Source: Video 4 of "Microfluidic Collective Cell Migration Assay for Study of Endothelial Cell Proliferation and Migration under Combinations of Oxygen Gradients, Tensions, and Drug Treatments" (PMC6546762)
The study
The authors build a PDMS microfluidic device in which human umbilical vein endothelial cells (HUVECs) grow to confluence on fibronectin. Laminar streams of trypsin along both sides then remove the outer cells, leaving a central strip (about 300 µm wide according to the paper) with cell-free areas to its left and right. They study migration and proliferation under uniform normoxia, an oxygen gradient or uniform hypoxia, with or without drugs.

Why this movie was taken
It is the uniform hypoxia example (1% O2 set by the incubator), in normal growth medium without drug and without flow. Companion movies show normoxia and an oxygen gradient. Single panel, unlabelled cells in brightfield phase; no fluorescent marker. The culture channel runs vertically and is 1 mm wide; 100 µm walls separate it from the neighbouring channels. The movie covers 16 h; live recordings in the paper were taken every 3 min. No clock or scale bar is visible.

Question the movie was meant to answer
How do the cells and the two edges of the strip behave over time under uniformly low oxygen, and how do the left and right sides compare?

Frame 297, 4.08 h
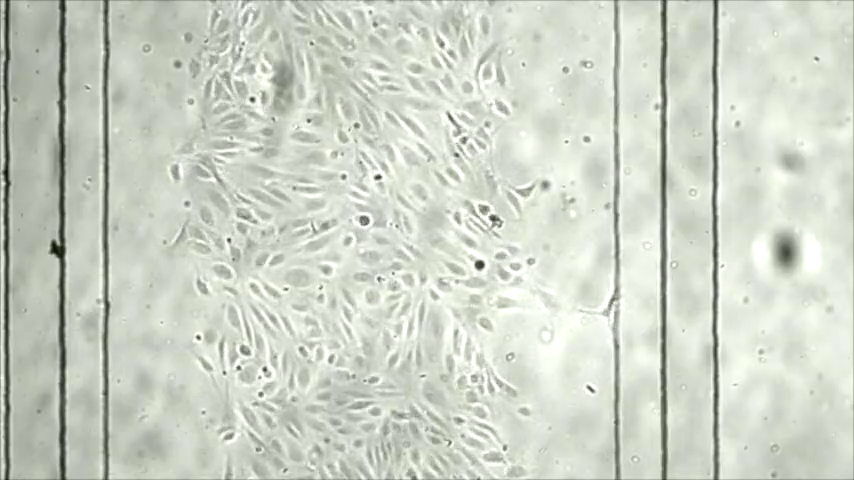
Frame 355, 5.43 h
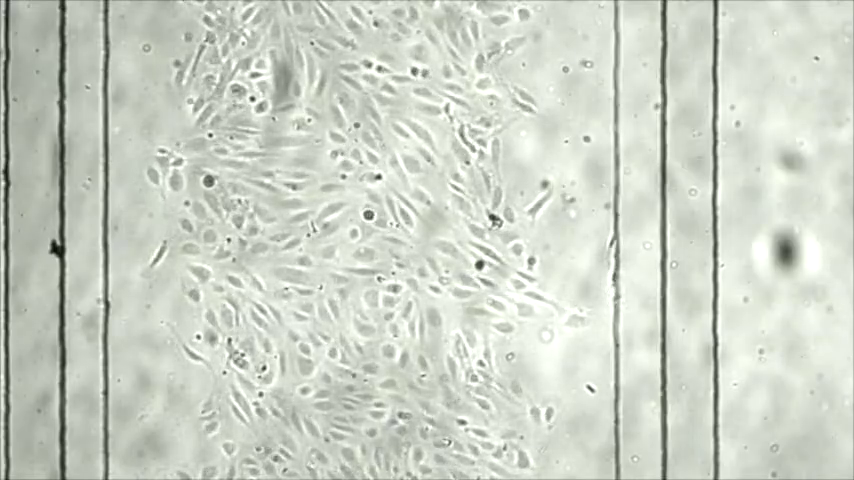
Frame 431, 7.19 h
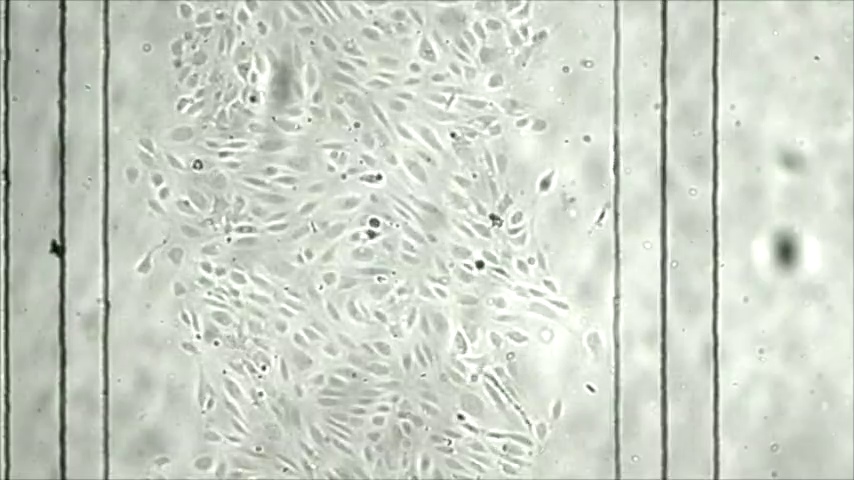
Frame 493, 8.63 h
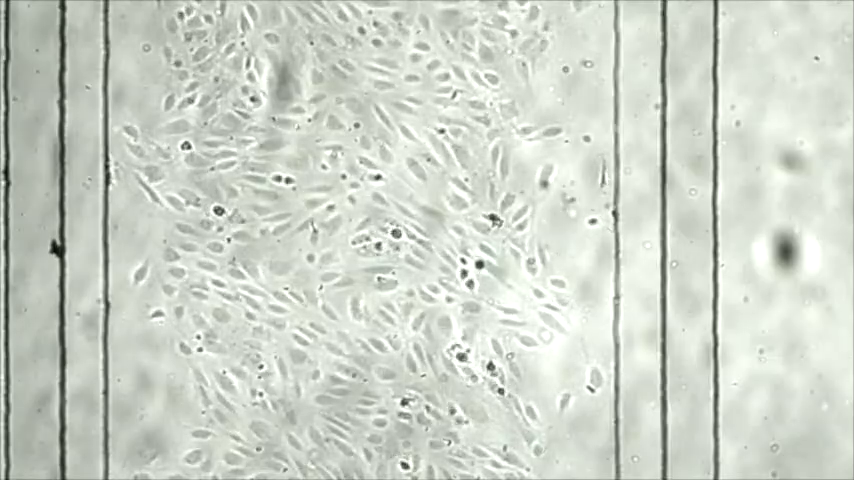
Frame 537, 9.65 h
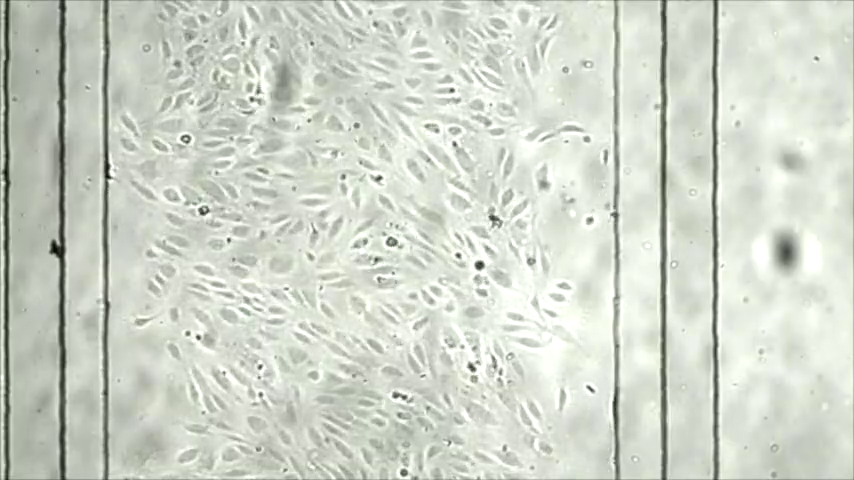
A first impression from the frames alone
Cells radiate like an aster or rosette, then curl into a swirl, and a cell later dies near the old core. Seen: at about 3.2-4.1 h elongated interior cells point toward a common centre. At 4.6-5.4 h a petal-like rosette occupies nearly the same place. By about 5.9-8.2 h curved cells there wrap around the centre instead, and by about 10 h the patch is roughly parallel. At about 11.6-11.9 h a cell collapses into a beaded string close to the former core, and another dark body appears beside it by 12.8 h. Known: elongated cell layers behave like active nematics, and in other epithelia extrusion and death concentrate at orientation defects. Inference: a +1-like defect may change from aster to spiral as confinement is released, relax into the aligned sheet, and leave a mechanically or biochemically stressed site. The notes describe patches and alignment but not this sequence. The link to death rests on one site and a gap of hours, so it is much weaker than the sequence of shapes.

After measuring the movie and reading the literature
Star-like cell fan is mostly an ordinary defect
In a low-oxygen sheet of blood-vessel cells, a spot that seems to go from star to swirl is mostly an ordinary half-turn fault in cell alignment beside a dividing cell, and a link to two later deaths nearby is neither shown nor ruled out.

What could not be done comes first: there is no stress map, the sequence is one example in one movie, and the test for deaths near old defects has no positive control. The death link is therefore not shown, rather than disproved.

The pictures the reader described are real. At 3.2-4.1 h elongated endothelial cells fan toward one point, and at 4.3-5.0 h a small group of wedge-shaped cells forms a second fan about 70 um away. Followed by optical flow, the first centre does not become the second; they remain separate pieces of the sheet, 42-50 px apart later on.

The alignment field mostly explains the fan. In 7 of 7 sampled frames at 2.7-5.4 h the patch holds a +1/2 defect, the comet-shaped fault where aligned domains meet, with a -1/2 partner that draws closer. A full +1 turn, as an aster or spiral needs, is found at all radii in 0 of 23 frames at one smoothing and 0 of 7 at another, while the same tests find it in synthetic patterns and in a few other places. Against this, at the finest smoothing the early fan does wind +1 at one radius in frames 239 and 259, so it comes near to an aster at that scale. Cells turn slowly but in one direction around the rosette, about 15 degrees in 4.2 h; this is far from a vortex, but not zero. The pair reappears and drifts until about 9.7 h, so annihilation is not established.

The reader missed a mitosis at the rosette core at 5.6-5.8 h, just as the pattern changes. It may contribute to the new look; that is untested.

Two later collapses, near 11.5 and 12.4 h, are genuine. A random interior point has a listed event within 15 px in that window in 6-11% of cases. Across three movies the strict events are not closer to +1/2 defects at 0.7-4 h lag than expected. At 7 h, the lag that matters here, the loose list shows an excess (24 of 144 versus 12.8), but equally for -1/2 (25 versus 14.5); the strict list is small (9 of 36 versus 4.9), and debris contaminates the lists.

Half-integer defects are about as common in the normoxia and gradient movies, so nothing here points to hypoxia. The source paper reports edge speed, directionality and cell number only. Such defects, and their relation to division and extrusion, are known from other systems. This is a routine HUVEC example of low interest.

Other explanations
1) A true +1 aster that turns into a spiral as one object (about 10%). For: fan looks radial; +1 at 5 px smoothing at frames 239 and 259; slow coherent rotation. Against: half-integer at 7 px and above at those frames; 0 of 23 robust +1 frames; centres are separate material points.

2) Two +1/2 defects that come close and mimic +1 (about 20%, especially for the early fan or frame 375). For: extra +1/2 at (382,286) and (390,306) at frame 375; +1 hits elsewhere look like such pairs. Against: extra defects come with -1/2 partners and depend on smoothing.

3) Mitosis makes the swirl look (contributes, about 40%; compatible with the best explanation). For: place and time, 1 of 1. Untested against other mitoses.

4) Former defects lead to later deaths (about 10%). The relevant lag is 6-7 h. At 7 h the loose list shows an excess within 20 px of both signs: 24 of 144 versus 12.8 expected (+1/2), 25 of 144 versus 14.5 (-1/2); strict list 9 of 36 versus 4.9 and 6 of 36 versus 5.0. Per-movie strict +1/2 p values 0.37, 0.67, 0.15; the pooled excess was not tested. Against: lack of sign preference; no excess at 0.7-4 h for +1/2 (strict 5 of 48 versus 6.3, 7 of 48 versus 6.4, 3 of 40 versus 4.5); loose list contains debris and moving cells. The test has no positive control, so its nulls do not prove absence.

5) Imaging artefact: rejected.

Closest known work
Nearest opened: PMC10372565 (passages). Fibroblasts on ridges imposing +1 and -1 defects; shape-dependent division rather than inward migration explains density at +1 cores. Same: elongated cells, defects, no organised inward flow reported. Differs: imposed integer defects, fibroblasts.

PMC10112887 (passages): modelled cell layer; half-integer defects nucleate in pairs and annihilate, and extrusion correlates with them; it cites Saw 2017 for epithelial experiments. Same: half-integer pairs. Differs: model, and extrusion close in time to the defect rather than 6-7 h later.

PMC5439518 (Saw 2017; identifier in the reference list of; not opened): defects and extrusion in epithelia.

PMC10019763 (not opened, abstract only): myoblast sheets, mostly self-propelling +1/2 defects.

No HUVEC defect-to-death paper appeared in six searches. What is left as new: only one described example in HUVECs at 1% oxygen.

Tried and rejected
- One +1 object from aster to spiral: not supported by ring winding at several smoothings (with controls in 6, 14, 38), though +1 appears at 5 px smoothing at frames 239 and 259.
- Fast vortex: not supported; about 15 degrees in 4.2 h. Whether this exceeds rotation at random points was not tested.
- Looser dark-event catalogues dropped as dominated by dust and moving cells; first defect-to-death script gave no output. The list used is mixed on its montage. The strict subset (48 events after frame 200, three movies) was not re-inspected, and I did not check that it contains both deaths; the loose list does.
- Chance proximity: a random interior point has a listed event within 15 px in frames 600-675 in 6% (strict) or 11% (loose) of cases, and in frames 431-811 in 10% or 25%. A pair of deaths near one core was not tested.

